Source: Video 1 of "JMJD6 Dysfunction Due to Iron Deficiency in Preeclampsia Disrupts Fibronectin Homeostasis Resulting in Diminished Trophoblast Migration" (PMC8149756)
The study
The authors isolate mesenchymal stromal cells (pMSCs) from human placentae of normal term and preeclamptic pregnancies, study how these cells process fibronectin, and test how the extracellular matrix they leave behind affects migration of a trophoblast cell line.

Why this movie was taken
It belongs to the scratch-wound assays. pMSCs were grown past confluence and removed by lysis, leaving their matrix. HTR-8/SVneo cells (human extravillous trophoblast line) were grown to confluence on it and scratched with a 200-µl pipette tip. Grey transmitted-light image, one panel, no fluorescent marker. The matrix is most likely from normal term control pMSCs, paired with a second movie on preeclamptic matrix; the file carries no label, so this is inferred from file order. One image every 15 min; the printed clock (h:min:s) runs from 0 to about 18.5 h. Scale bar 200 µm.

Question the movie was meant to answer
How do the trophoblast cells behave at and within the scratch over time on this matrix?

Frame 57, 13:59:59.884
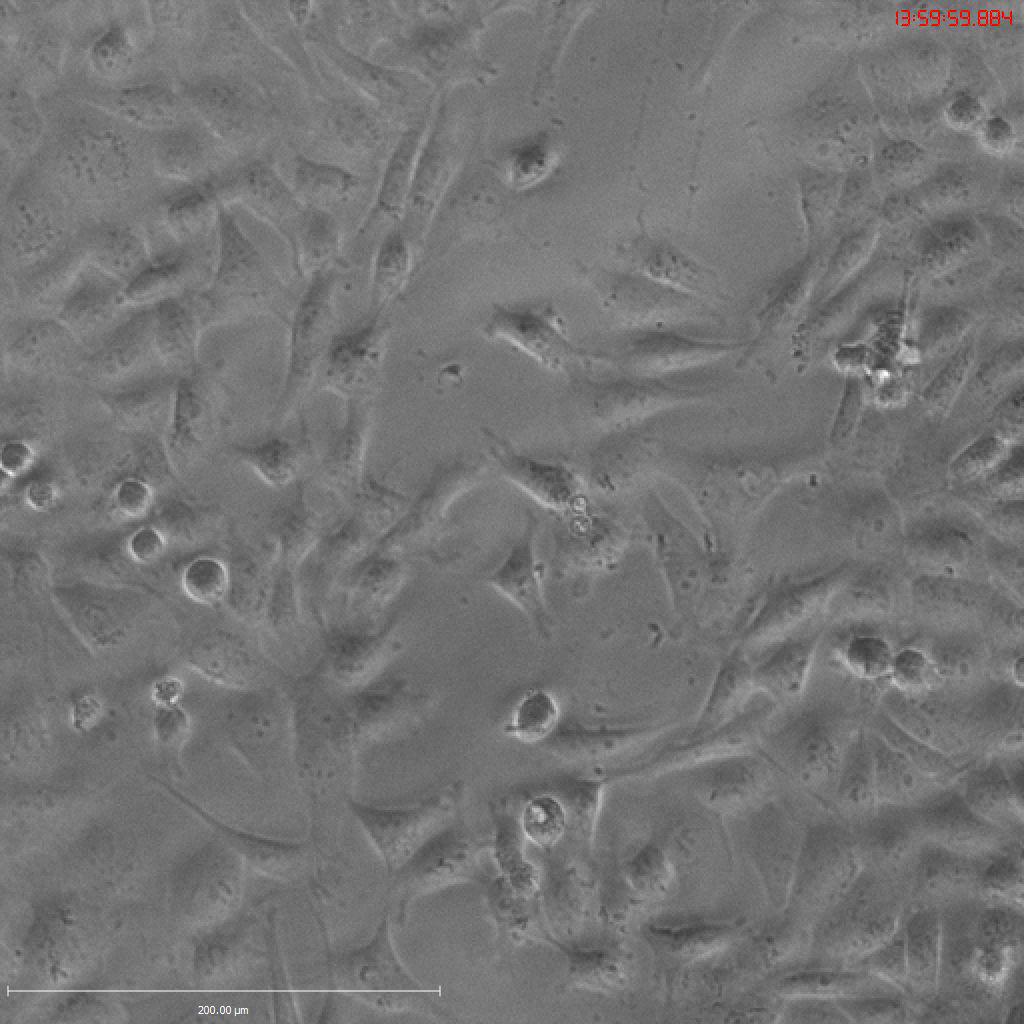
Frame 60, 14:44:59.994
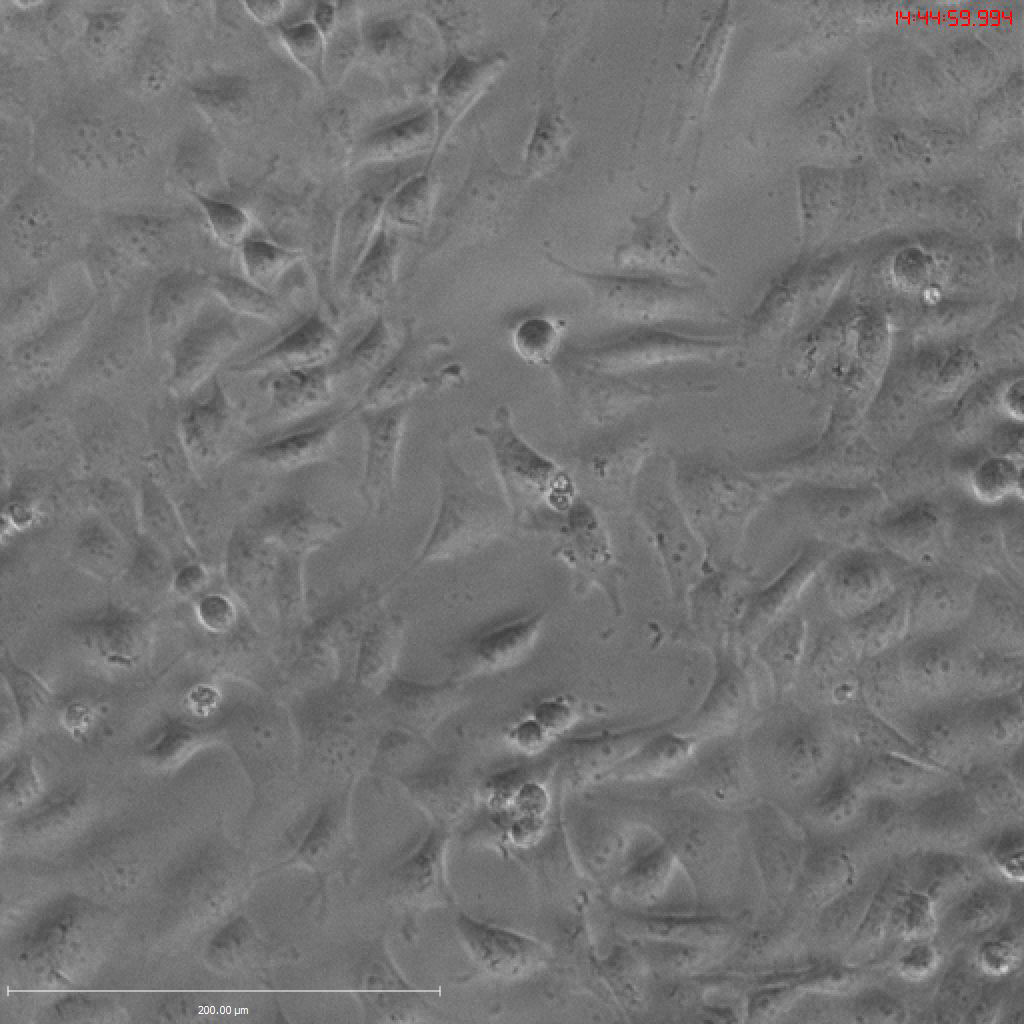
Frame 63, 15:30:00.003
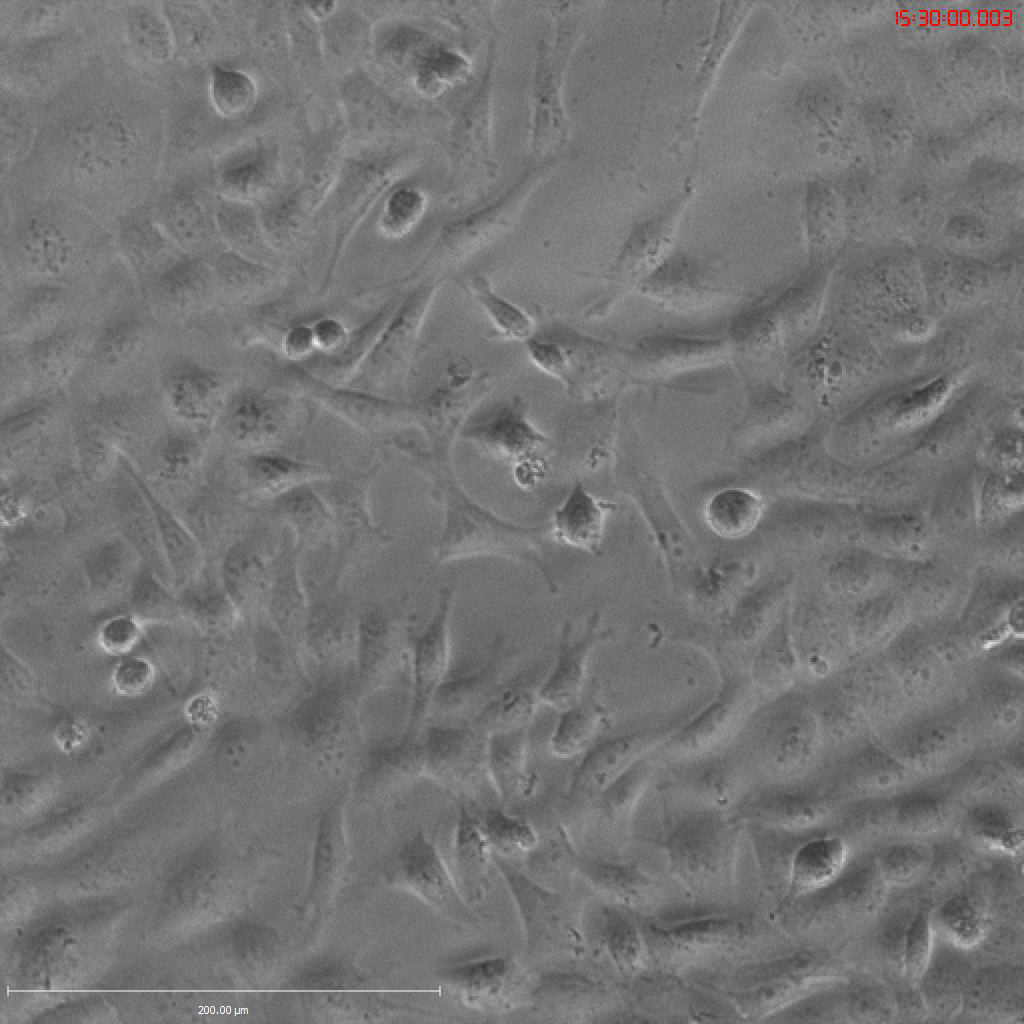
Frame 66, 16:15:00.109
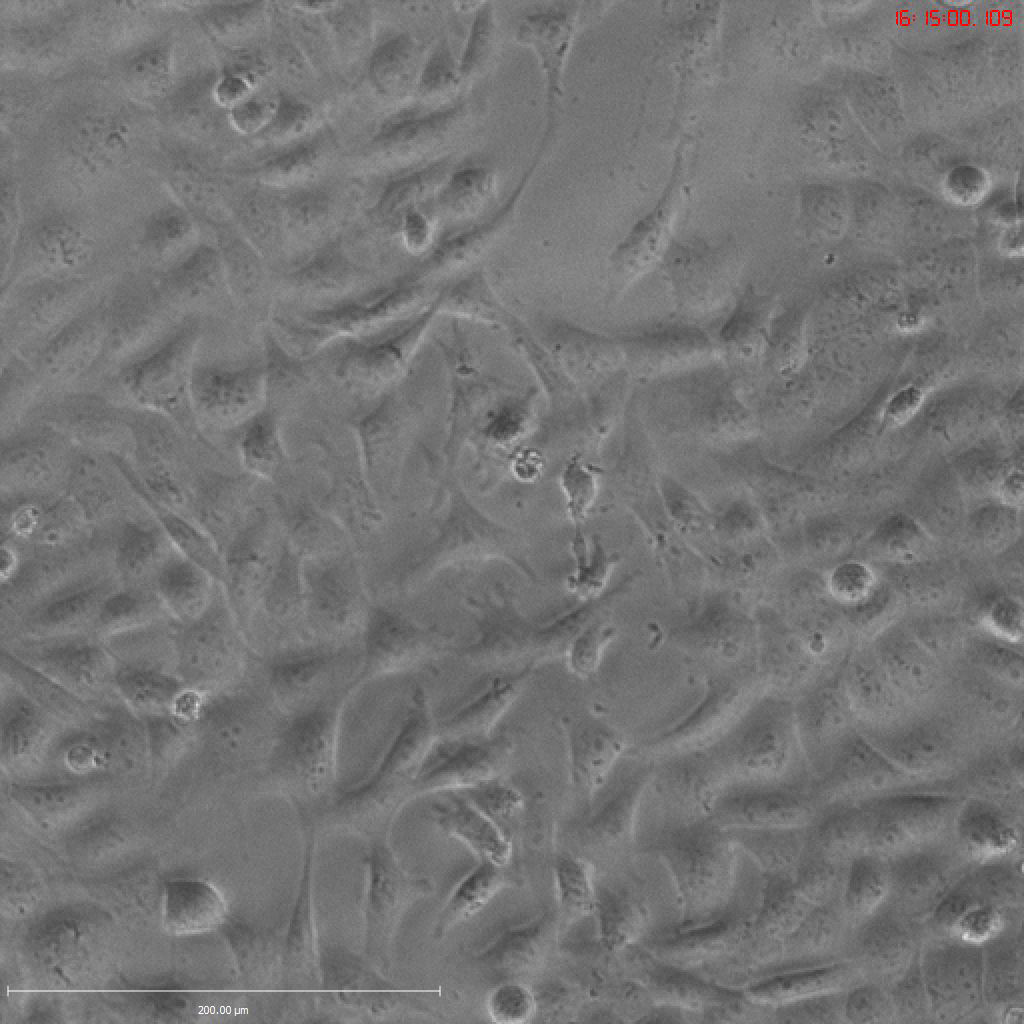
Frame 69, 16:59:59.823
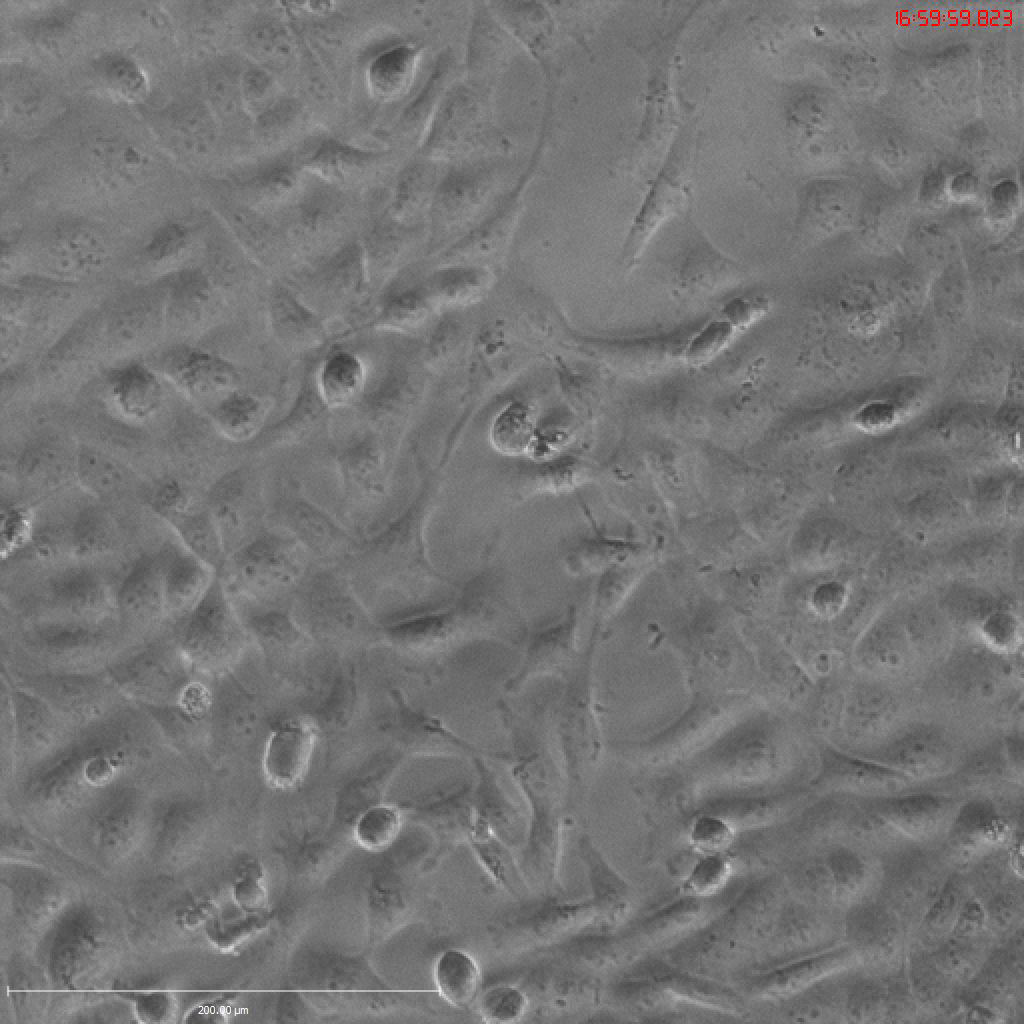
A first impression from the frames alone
A smooth, concave hole inside the layer that its neighbours stop filling for hours. Seen: as cells pass around it, a patch of bare-looking substrate is enclosed with a smooth arc on its denser-layer side. It narrows at first. From about 16:45 to 18:30 the arc on the denser side hardly moves, leaving a pocket roughly 40 µm wide, while cells close by migrate, divide and cross wider gaps. Known: epithelial edges round small gaps can form contractile actin arcs, and cells bridge poorly over non-adhesive patches. Inference: either the tip stripped this spot of fibronectin, so edge cells hang as a taut arc, or a very thin unlabelled lamella already covers it. A stalled edge with a smooth outline favours a poor-adhesion patch over an actively closing purse string.

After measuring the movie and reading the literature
Small smooth-edged hole is still slowly closing
One small smooth-edged hole left as trophoblast cells close a scratch is real, but its curved edge kept creeping inward at about 3 to 6 micrometres per hour during the period it was said to be stalled.

When trophoblast cells close this scratch, the last gaps are left as small pockets. The reader picked one beside a comma-shaped fragment and proposed that its smooth edge had stalled over a spot where the pipette tip had stripped fibronectin.

The decisive tests of that cause, stains for fibronectin, actin and phospho-myosin, cannot be run here. What can be tested is whether the edge stalled.

The pocket is real. It is enclosed by about frames 62-65, has a smooth concave rim, and is still about 38 by 41 um at the last frame. 

The stall is not. Over frames 68-75, the interval said to be still, the denser-side arc moved inward on 7 of 7 tracked rays at 3.0-6.1 um/h. A second method, shifting whole intensity profiles, gave 13 of 13 rays inward at 2.9-5.9 um/h. Substrate marks show no matching drift. In favour of the reader, the opposite left edge is static on 2 of 2 rays, parts of the arc paused around frames 67-70, and the arc is slower than the main front, roughly 8 um/h.

Whether the pocket is bare or under a thin lamella is not settled. Its fine texture persists in 5 of 5 later epochs with 40-px windows but in only 1 of 5 with 25-px windows, where the test itself loses power (63% of known bare windows pass). Thin-cell windows beside the arc failed 9 of 9. This leans to bare.

The history weighs against a patch cells cannot hold, but only in part. At frames 43-45 a front cell reached the area and the local debris pattern was lost. Later, cells stood on the strip at the pocket's lower rim, withdrew, and advanced again. The centre was never visibly covered.

Similar-looking pockets appear in 4 of 5 other movies and fill in 2 of those 4; their edge speeds were not measured.

The source paper measures wound area or its slope and does not discuss pockets in the passages read, Figure 7 or Supplementary Figures 3-5. Smooth edges and curvature-dependent closure of small gaps are well described in epithelia (PMC4510701). Keratinocyte sheets even close 100 um non-adhesive gaps (PMC4309897), so a smooth 40 um pocket is neither unusual nor evidence of lost adhesion.

I conclude, at about 0.8, that this one pocket is an ordinary concave gap still narrowing from one side. Its mechanism is untested.

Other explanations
1. Poorly adhesive patch stripped by the tip. For: scratching can destroy coatings (stated in PMC5739469); static left edge; slow arc. Against: arc advances on all rays; lower rim strip was occupied earlier. Untested: no matrix stain; the centre never visibly held a cell. About 0.1.
2. Thin lamella already covers the pocket. For: texture test fails in small windows (1 of 5 at 25 px). Against: 5 of 5 at 40 px, and thin-cell windows beside the arc fail 9 of 9. About 0.12; it may coexist with the main account at the rim.
3. Contractile purse string. Compatible with smooth inward motion; one-sided motion with a static left edge does not resemble a symmetric ring. Untestable without actin; a sub-question of the main account.
4. Drift or focus artefact. Rejected by fixed substrate marks. Under 0.02.

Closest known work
Nearest: PMC4510701 (opened): gap geometry sets edge speed; purse-string closure gives smooth, round edges; cable and crawling coexist. Same: smooth concave edge of a small gap. Differs: mature epithelium, stencil-made gaps, actin imaged. Nothing new is left except the cell line.
PMC4309897 (opened): HaCaT sheets always close 100 um non-adhesive gaps and close about 20% of 150 um ones; adhesive 100 um gaps close in 3.6 h. Differs: known non-adhesion, well-joined cells.
PMC5739469 (opened): states scratch assays destroy ECM coatings; not tested on this matrix.
PMC12527913 (abstract only): purse-string-like motion at concave edges.
Two searches found no HTR-8/SVneo paper on pocket closure.

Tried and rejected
Local-SD segmentation leaked and under-filled the pocket, not used. Radial contours were poor before frame 64 and noisy later: trend only. Broad-band pattern correlation was dominated by debris and halo shading, and even went negative inside the pocket, so it could not test coverage; replaced by a fine band with shifted nulls and controls. That test passes at 40 px but lacks power at 25 px. Centroids of debris marks jittered up to 3 px. Purse string versus crawling could not be decided at 15 min without actin.

